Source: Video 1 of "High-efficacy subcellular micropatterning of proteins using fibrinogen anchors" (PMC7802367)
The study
The authors print proteins onto chosen areas of PEG-coated glass with UV light (micropatterning) and compare printing a protein directly with attaching it to a printed fibrinogen anchor.

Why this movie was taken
It is a microtubule gliding assay with purified proteins, no cells. A biotinylated Drosophila kinesin-1 fragment (motor domain plus coiled coil) was placed on a circular area of PLL-PEG-coated glass. Left panel, 'Directly Patterned': kinesin adsorbed straight onto the UV-exposed glass. Right panel, 'Sandwich': kinesin bound through fibrinogen-biotin-ATTO490LS and NeutrAvidin. GMPCPP-stabilized microtubules labelled with HiLyte-647 tubulin (bright rods) were added with ATP and imaged by TIRF microscopy, which shows only what is close to the glass. The purple circle marks the kinesin area; outside it is PLL-PEG. The opening frames carry an overlay: filled purple disc for kinesin, hatching for PLL-PEG. Scale bar 10 µm. A clock in seconds is printed, reading 996 sec at the end; the frame interval is not stated.

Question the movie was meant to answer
How do microtubules behave inside and outside the kinesin area, and does this depend on how the kinesin was attached?

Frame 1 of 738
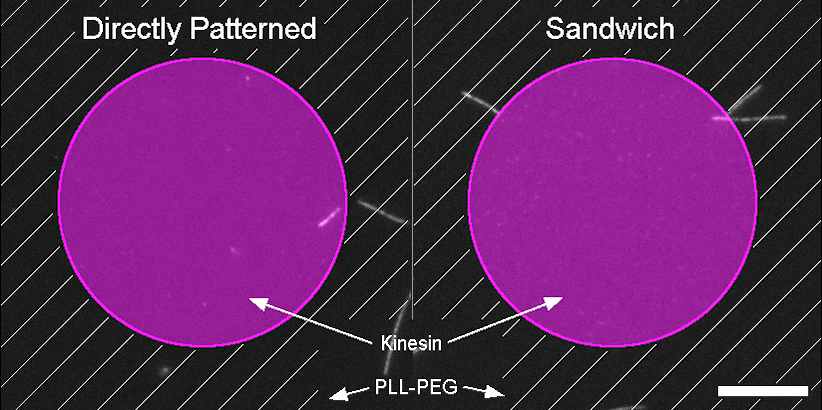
This is a stripped-down transport system: kinesin-1 motors fixed to glass, stabilized microtubules, and ATP as fuel. In solution-based gliding assays generally, each kinesin head binds the microtubule lattice, hydrolyses ATP and steps toward the plus end; because the motor is anchored, the filament is pushed along with its minus end leading. GMPCPP keeps the microtubules from shrinking, so later displacement should reflect motor work rather than growth or loss at the ends. PLL-PEG should resist protein adsorption, leaving filaments there with nothing to hold or drive them. The test is whether kinesin stays active when adsorbed directly onto UV-exposed glass, where it might denature or lie with its heads blocked, or works better when held by its biotin through NeutrAvidin and fibrinogen.

At this moment few microtubules are near either surface. On the directly adsorbed kinesin, one short filament lies just inside the rim, with others out over PLL-PEG. On the sandwich, filaments several micrometres long meet or cross the rim, and the interior holds no obvious rods, though the overlay could hide faint ones. Filaments over PLL-PEG are close enough to the glass for TIRF, but that does not prove binding. A single frame cannot yet show gliding or distinguish the two attachments.

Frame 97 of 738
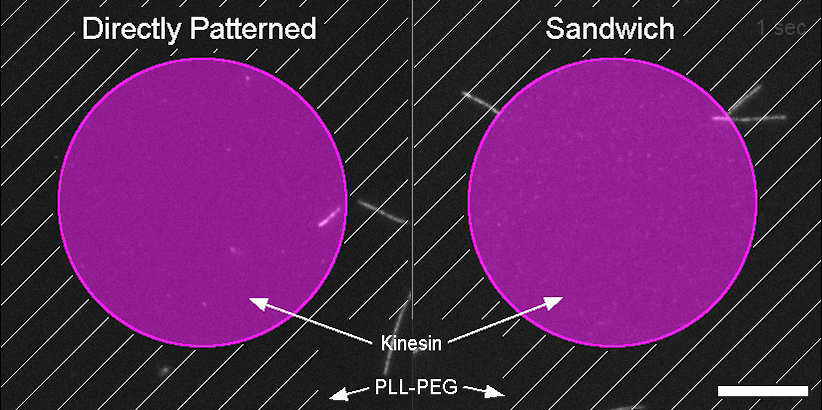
Neither kinesin surface has visibly moved a microtubule yet, and this says nothing about motor activity. Every filament keeps its position and angle, including the short one on the directly adsorbed kinesin and those at the sandwich rim. The clock now fading in reads only 1 sec, so the introduction is most likely one held image rather than 97 successive time points.

Even the filaments over PLL-PEG show no jitter. In a real recording that could mean they were stuck to the glass, but here it probably just means no experimental time has passed. In other gliding assays with ample ATP, kinesin-1 moves microtubules at roughly half to one micrometre per second, so even active motors would produce little displacement within the first second. The stillness therefore cannot be read as denatured kinesin on one side or poor attachment on the other, and the comparison starts when the clock runs.

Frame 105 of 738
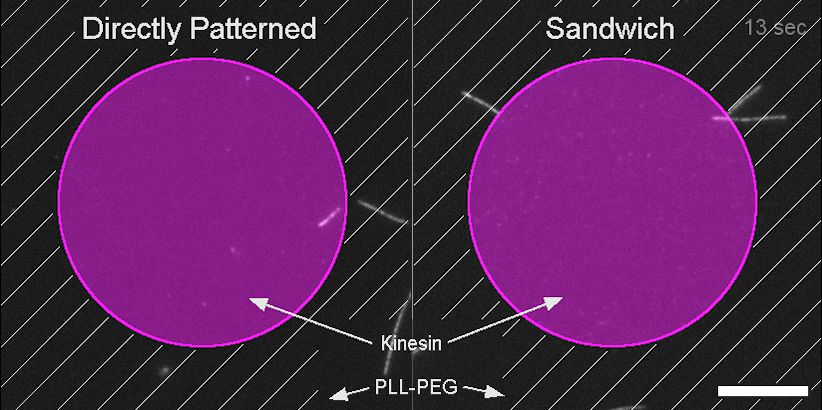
Neither kinesin surface has visibly transported a microtubule, although the clock has advanced from 1 to 13 seconds. At the usual kinesin-1 speeds, a driven filament would have gone about 6 to 12 µm. Yet the short filament on directly adsorbed kinesin holds its position and angle, and the one crossing the sandwich rim keeps its end at the same place inside.

Because the clock is running, the images are probably live. Too few working motors then engage either filament, or they grip without stepping, as kinesin does when ATP is lacking. The rim-crossing filament could also be pinned by its length over PLL-PEG. The filaments over PLL-PEG show no jitter either, where weakly held ones should wobble, so they are probably stuck nonspecifically. A held opening image beneath the fading overlay is not yet excluded, so I would not call either surface inactive.

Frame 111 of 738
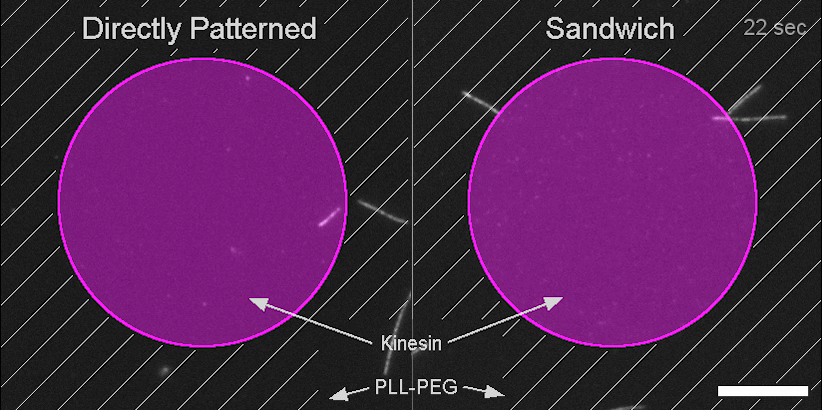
Still no kinesin-driven transport is visible on either surface, and no new microtubule has landed. By 22 seconds, motors at typical kinesin-1 speeds could have carried a filament about 10 to 20 µm, a third or more of the way across the kinesin area. Yet the short filament on the directly adsorbed kinesin and the one crossing the sandwich rim keep both position and angle.

The filaments over PLL-PEG are just as still, and so are the faint specks on the sandwich. If the images are live, as the running clock suggests, stalled filaments over kinesin point to motors that are inactive or bound tightly without stepping, while those over PLL-PEG need separate nonspecific sticking. So few filaments are in contact with either kinesin area that this stillness does not separate the two attachments. Movement or a fresh landing would.

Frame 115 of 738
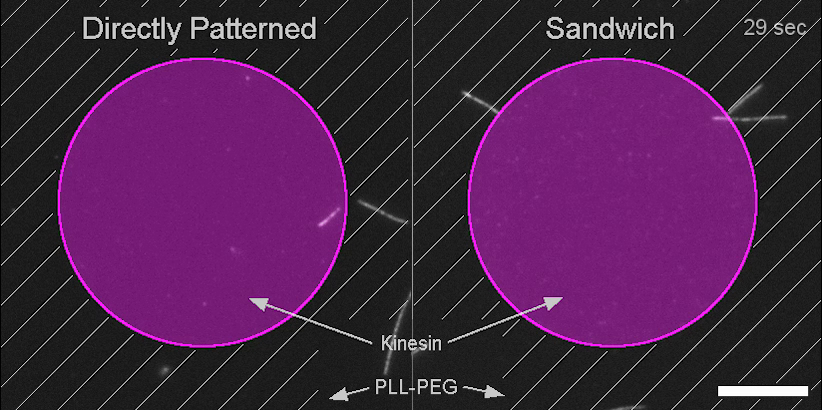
Neither kinesin surface has moved or kept a new microtubule by 29 seconds, but material from solution is reaching the glass. A faint speck appears at 25 seconds on the directly adsorbed kinesin, about 1.5 µm inside its upper rim, and is gone by 29. A small tubulin fragment or a filament tip probably came within TIRF range and left again without being held. This visit also shows that the recording is live, so the stillness of the older filaments is real.

The short filament on directly adsorbed kinesin and the one crossing the sandwich rim are still in place, although seven more seconds at typical kinesin-1 speeds would give about 3 to 7 µm of travel. Just outside the sandwich rim, another filament's outer tip shifts by little more than 0.1 µm, too little to tell a push from a wobble. Motors that are inactive or grip without stepping, or plain sticking, could hold the rest. The slight dimming inside both circles is the overlay fading, not a loss of motor or tubulin.

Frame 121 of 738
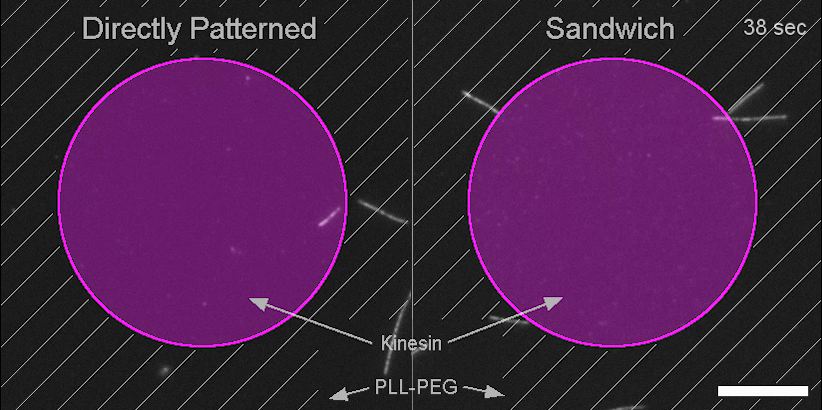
A microtubule has reached the glass beside the sandwich kinesin. A faint spot over PLL-PEG, a little over 2 µm outside the lower rim, shows at 31 to 34 seconds. By 38 a filament roughly 4 µm long lies there, from near that spot to the rim. No rod crossed the kinesin area beforehand, so it came down from solution, apparently with its outer end first. Motors at the rim may then have caught the inner tip, but that first contact over PLL-PEG suggests motors were not needed to bring it in, and it has not yet visibly moved.

The older filaments over PLL-PEG hardly move and are therefore probably stuck nonspecifically. On directly adsorbed kinesin, a compact particle has also settled at the upper rim by 38 seconds. The short filament there stays put, as expected if motors are denatured or grip without stepping, though it too could be stuck. The older filament crossing the sandwich rim may be pinned by its outer part, so its stillness is weak evidence against motor activity.

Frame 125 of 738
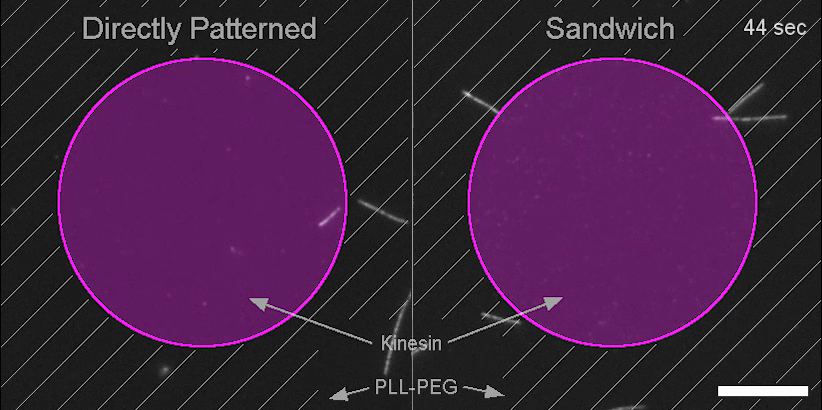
The new microtubule beside the sandwich kinesin has shifted outward, roughly along its own length. Between 38 and 41 seconds it moves nearly 1 µm and its inner end draws off the rim. By 44 seconds it has barely slid further but has tilted slightly, now wholly over PLL-PEG.

Motors at the rim could have pushed it out until its trailing tip lost contact, which would explain slide, then stop. But one short step of about 0.3 µm per second, slower than typical gliding, is also within reach of diffusion of a loosely held filament, and the tilt without motor contact favours loose holding. I would not yet call it transport.

The movement does show that PLL-PEG need not immobilize a microtubule, so the motionless older filaments there may have their own sticking points. The short filament on directly adsorbed kinesin and the older one crossing the sandwich rim remain in place. The specks on the sandwich look clearer probably because the overlay is thinning.

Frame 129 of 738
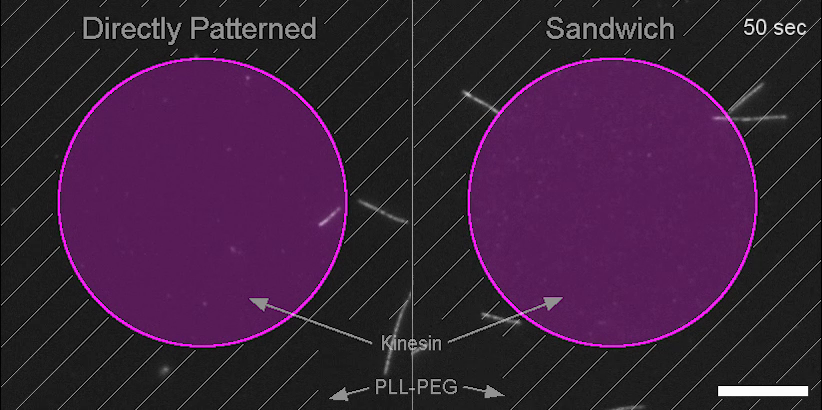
Neither kinesin surface transports, captures or releases a microtubule between 44 and 50 seconds. The informative filament is the recent arrival beside the sandwich kinesin. It now lies still over PLL-PEG, its near end just outside the rim, with the position and tilt it had at 44 seconds. That weakens my suggestion that it was loosely held, since a free or singly tethered filament should keep drifting or swivelling. It has probably settled onto nonspecific contacts. Its earlier outward slide still fits either a brief push by rim motors or diffusion before sticking, and the halt fits both, because no motors should lie beneath it now.

The short filament on directly adsorbed kinesin stays fixed, although six seconds of typical gliding would carry it about 3 to 6 µm. Inactive motors, motors gripping without stepping, or plain sticking all remain possible. The sandwich interior still holds only faint specks, so its motors have had no rod to carry and their activity is largely untested.

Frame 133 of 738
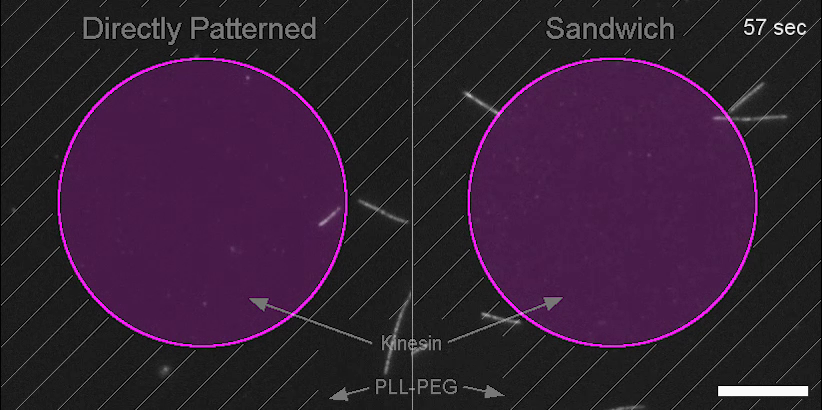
Neither kinesin surface drives, captures or releases a microtubule between 50 and 57 seconds. The recent arrival beside the sandwich kinesin keeps its place and tilt over PLL-PEG, now unchanged for about 13 seconds. This strengthens the reading that it settled onto nonspecific contacts, beyond the reach of the motors at the rim.

The short filament on directly adsorbed kinesin also stays fixed. Because it lies wholly over the kinesin area, no outer part on PLL-PEG can be holding it back, so the motors beneath it are probably inactive or gripping without stepping, though plain sticking is still possible. One faint speck on that surface disappears while its brighter neighbours stay. It may be a small tubulin fragment that detached or bleached, and it says nothing about motor stepping.

No rod has yet landed inside the sandwich area, so its motors remain untested and the two attachments cannot be ranked.

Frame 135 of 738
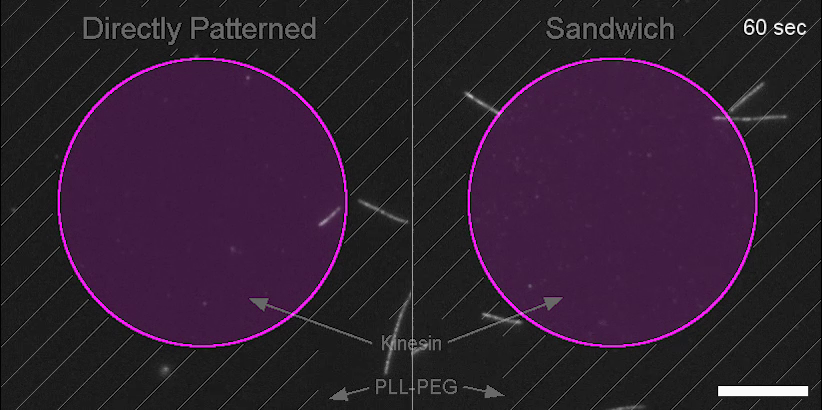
The sandwich kinesin surface has probably gained its first new tubulin-labelled particle: a compact bright spot, absent at 57 seconds, lies about 3 µm inside the lower rim at 60. It came without any rod crossing the area, so it most likely arrived from solution. It could be a short microtubule fragment, a tubulin aggregate, or the tip of a longer microtubule touching the glass end-on while the rest extends above the TIRF layer. If it is a tip, motors could bind further along the lattice and draw the filament flat, so a spot lengthening into a rod would be the sign of capture. One appearance cannot show binding to kinesin or stepping.

The other microtubules show no clear displacement, including the short one on directly adsorbed kinesin and the recent arrival at the sandwich rim. Three more seconds add little to the case against the directly adsorbed motors, and the sandwich motors still have no evident rod to carry.

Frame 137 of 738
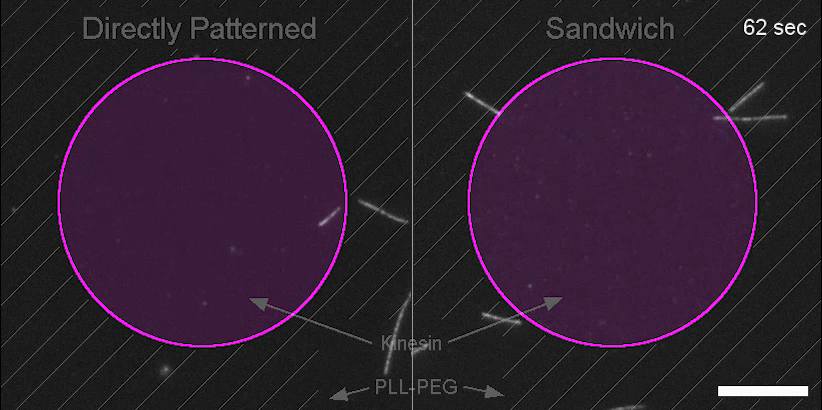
Neither kinesin surface captures or transports a microtubule between 60 and 62 seconds. The new tubulin-labelled particle on the sandwich kinesin stays compact and in place. A short fragment driven by working motors would typically have gone about 1 to 2 µm in that time, so active gliding of this particle is now less likely. It may be an aggregate, a fragment stuck nonspecifically or held by non-stepping motors, or the tip of a microtubule standing off the glass. Because it has not lengthened into a rod, there is no sign yet that motors are drawing a filament down.

The short filament on directly adsorbed kinesin and the filaments at the sandwich rim and over PLL-PEG also hold their positions. The dimming across both kinesin areas is the overlay fading, not lost protein. The two attachments still cannot be ranked.

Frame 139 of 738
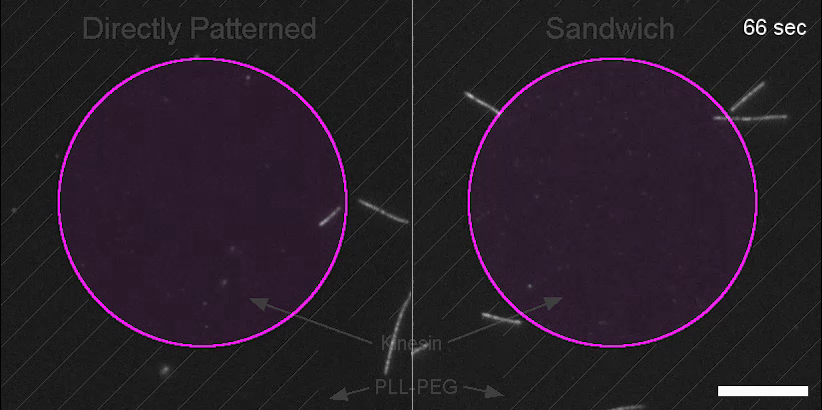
The directly adsorbed kinesin surface has probably gained a tubulin-labelled particle of its own. A faint compact spot, absent at 62 seconds, sits by 66 about 7 µm inside the lower rim, among specks that were already there. It most likely came from solution, as a small fragment, an aggregate or a filament tip touching the glass. With a similar arrival on the sandwich, such spots do not distinguish the attachments or show motor binding, and this one could still be a brief visit.

The particle on the sandwich kinesin has stayed compact and in place for about six seconds, in which typical gliding would cover 3 to 6 µm. It is therefore probably stuck or held without stepping, and nothing suggests motors are pulling a longer filament down. The short filament on directly adsorbed kinesin and those at the sandwich rim also remain fixed. Neither surface has yet shown transport, and the sandwich interior still lacks a rod to test its motors.

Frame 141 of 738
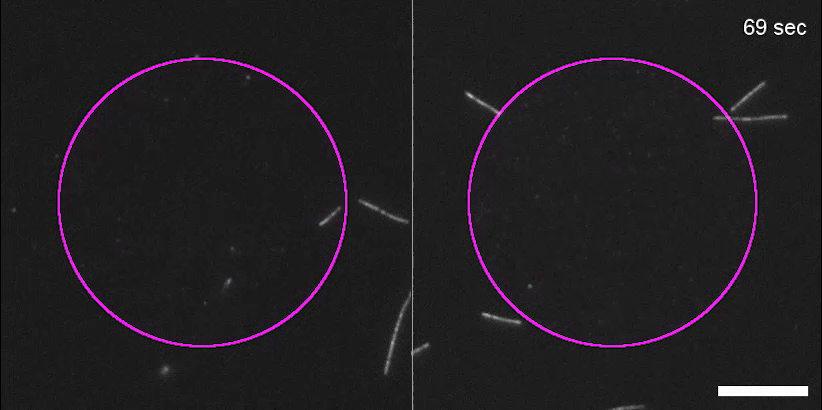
The tubulin-labelled particle that recently arrived on the directly adsorbed kinesin is probably a microtubule tip coming down onto the surface. Compact at 66 seconds, it has become a short streak about 1 µm long by 69, brighter at one end and with a fainter tail. In TIRF, this suggests a filament tilting toward the glass, with part of it still higher. That makes an aggregate, one of my earlier suggestions, less likely.

Stepping motors could be drawing the filament down by pulling along its lattice, but thermal swivelling about a single attachment would look the same. The brighter part has shifted only a few tenths of a micrometre, so this is not yet gliding. If it lengthens steadily and then travels, some directly adsorbed motors must be working.

The older short filament there remains fixed, and the particle on the sandwich is still compact. With the overlay now cleared, the sandwich interior still shows no landed rod, so it was not hiding one.

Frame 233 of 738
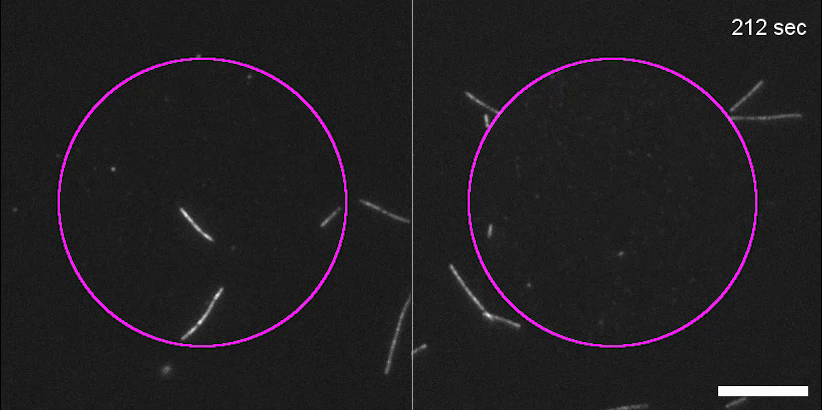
The two kinesin surfaces are beginning to differ: directly adsorbed motors hold microtubules without transporting them, while the sandwich motors probably push them out. On the directly adsorbed surface, the descending tip has become a flat microtubule about 7.5 µm long by 72 seconds. It bends slightly by 118 and then stays fixed; a second, about 5 µm long, lands by 178 and is also still at 212. Each lies wholly over kinesin, so damaged or badly oriented motors that bind without productive stepping are likely, though sticking to UV-exposed glass remains possible. In other work, kinesin adsorbed to glass without a protective protein layer tends to denature or lie with its heads blocked [PMC2586618].

On the sandwich, the rim-crossing filament slid about 1.7 µm outward along its length by 94 seconds, at up to 0.15 µm per second, and stopped once its inner end reached the rim, so my idea that it was pinned was wrong. That is expected if motors propel a filament until its trailing end loses them. Other filaments, including two newcomers by 162 seconds, lie outside near the rim, possibly parked the same way, but their paths were not seen. A rod about 1 µm long stays inside, so not every bound filament moves.

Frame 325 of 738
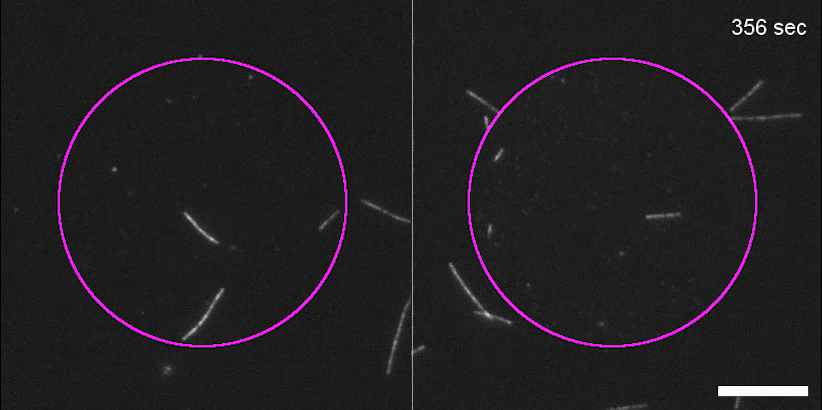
The sandwich kinesin is now transporting a microtubule, the clearest evidence so far that its motors step. A filament nearly 4 µm long, absent at 212 seconds, lies inside the left rim at 237 and glides end-first toward the opposite side, covering about 16 µm by 356 seconds. Its constant length and heading fit motor transport, not diffusion. Its minus end presumably leads.

The pace is uneven: about 0.3 µm per second between 262 and 284, then below 0.1 until 330. Low ATP alone should slow it steadily, so patchy active motors or damaged ones acting as brakes are likelier. The older 1 µm rod stays put, and another short one has landed nearby.

On directly adsorbed kinesin, the central filament shifts only about 0.5 µm around 305 seconds, then holds, and the others barely move.

Over PLL-PEG, one filament slides about 1 µm outside the sandwich rim and another swivels. I overstated that filaments parked there are firmly stuck.

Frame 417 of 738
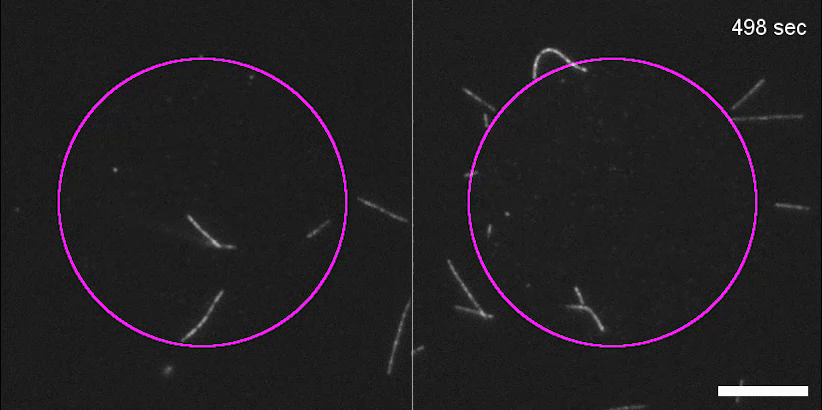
The sandwich kinesin now shows working motors: they carry microtubules to the rim, buckle one and apparently break another. The gliding filament moves in bursts, stalling near 385 seconds and reaching about 0.3 µm per second, and is wholly outside by 449. It slips nearly 2 µm further, perhaps by diffusion or over stray motors, then stops. The short rod that landed near the left rim moves almost 4 µm and stalls across the rim, while the older 1 µm rod stays fixed.

Near the upper rim, a new filament glides along its length until its front catches at the rim by about 470 seconds. Its rear advances roughly 2 µm more by 498, bowing the middle out over PLL-PEG. Microtubules are too stiff to bend this much thermally; motors probably push against a pinned front. Near the lower rim, a newcomer about 9 µm long glides some 4 µm inward, then its front stalls and it kinks just behind at 486. It seems to part there: a front piece of about 2 µm stays, while the rear pushes past on a new heading. In other gliding assays most breaks follow such pinning of the leading tip [PMC9719553].

On directly adsorbed kinesin, one filament creeps only about 1.4 µm in 142 seconds, so a few motors may work weakly. The hook on the central filament is probably a second microtubule landing.

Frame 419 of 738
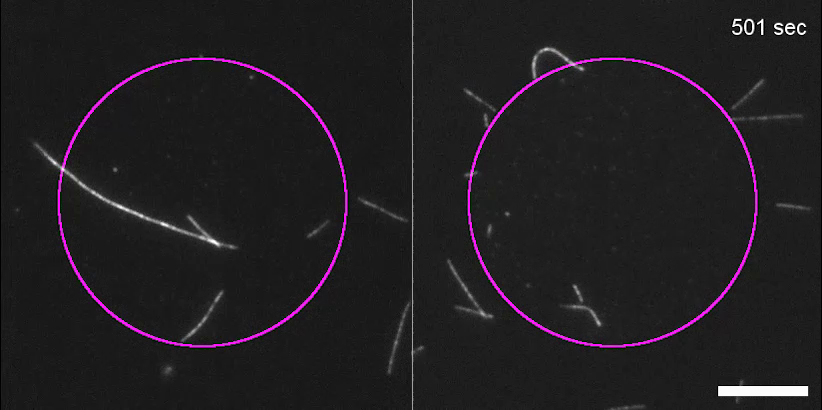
The directly adsorbed kinesin surface has captured a very long microtubule, roughly 25 µm, confirming that the hook was the tip of a second filament landing. At 498 seconds only that tip and a faint haze trailing from it lay within reach of TIRF. By 501 the whole filament is down, ending about 4 µm out over PLL-PEG. Its anchored tip has not moved, so this is landing, not gliding. Laying down some 20 µm within three seconds far outpaces kinesin stepping. The filament more likely swung down thermally or with flow, and successive contacts with motors or exposed glass then held it. Binding therefore works here, but the neighbouring filaments still do not advance.

On the sandwich, the rear piece of the broken filament near the lower rim advances about 0.7 µm, at roughly 0.2 µm per second, as expected of stepping motors. Its new front runs on past the front piece and is faint, so it probably lies slightly off the glass where no motor has yet caught it. The front piece barely moves. The buckled filament's inner end advances perhaps 0.3 µm toward its held front, consistent with continued pushing.

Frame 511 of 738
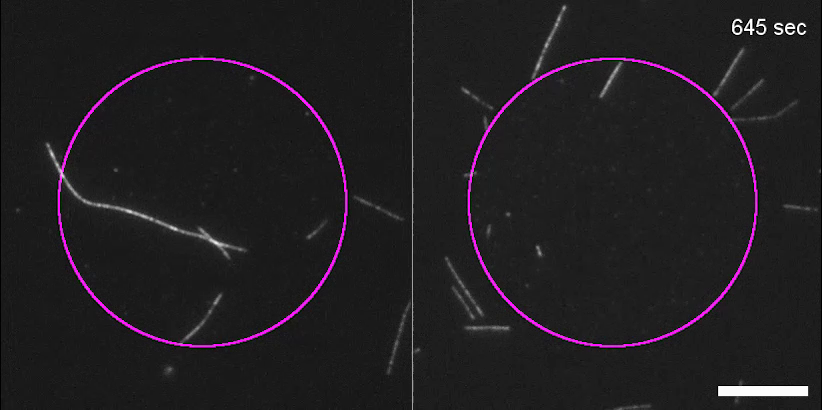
The sandwich kinesin now completes whole transport runs, from landing to ejection. A microtubule about 6 µm long, absent at 501 seconds, is down near the centre by 517 and glides end-first at roughly 0.2 to 0.3 µm per second. From about 564 to 589 its front is held and its body buckles into an S, as if motors kept pushing. It then frees itself, steers onto a new heading and is fully outside by 645. The rear piece of the broken filament crosses the lower rim and is outside by about 570, so the break sent it out by a new route. The front piece, a rod about 2 µm long, creeps about 6 µm, and another filament has landed by 645.

The buckled filament at the upper rim runs out of motors at its rear. Between 510 and 514 seconds its trailing end slips off the kinesin and swings out over PLL-PEG, pivoting on its front tip, which stays caught at the rim. That fits elastic recoil once motors let go of the rear. Some bend remains until about 560, so contacts over PLL-PEG probably held it for a while.

On directly adsorbed kinesin, the short central filament advances about 2 µm along its length, and the long one's inner tip about 1 µm, while its outer part bends. Some motors there probably step, but over ten times more slowly, perhaps dragged by damaged neighbours.

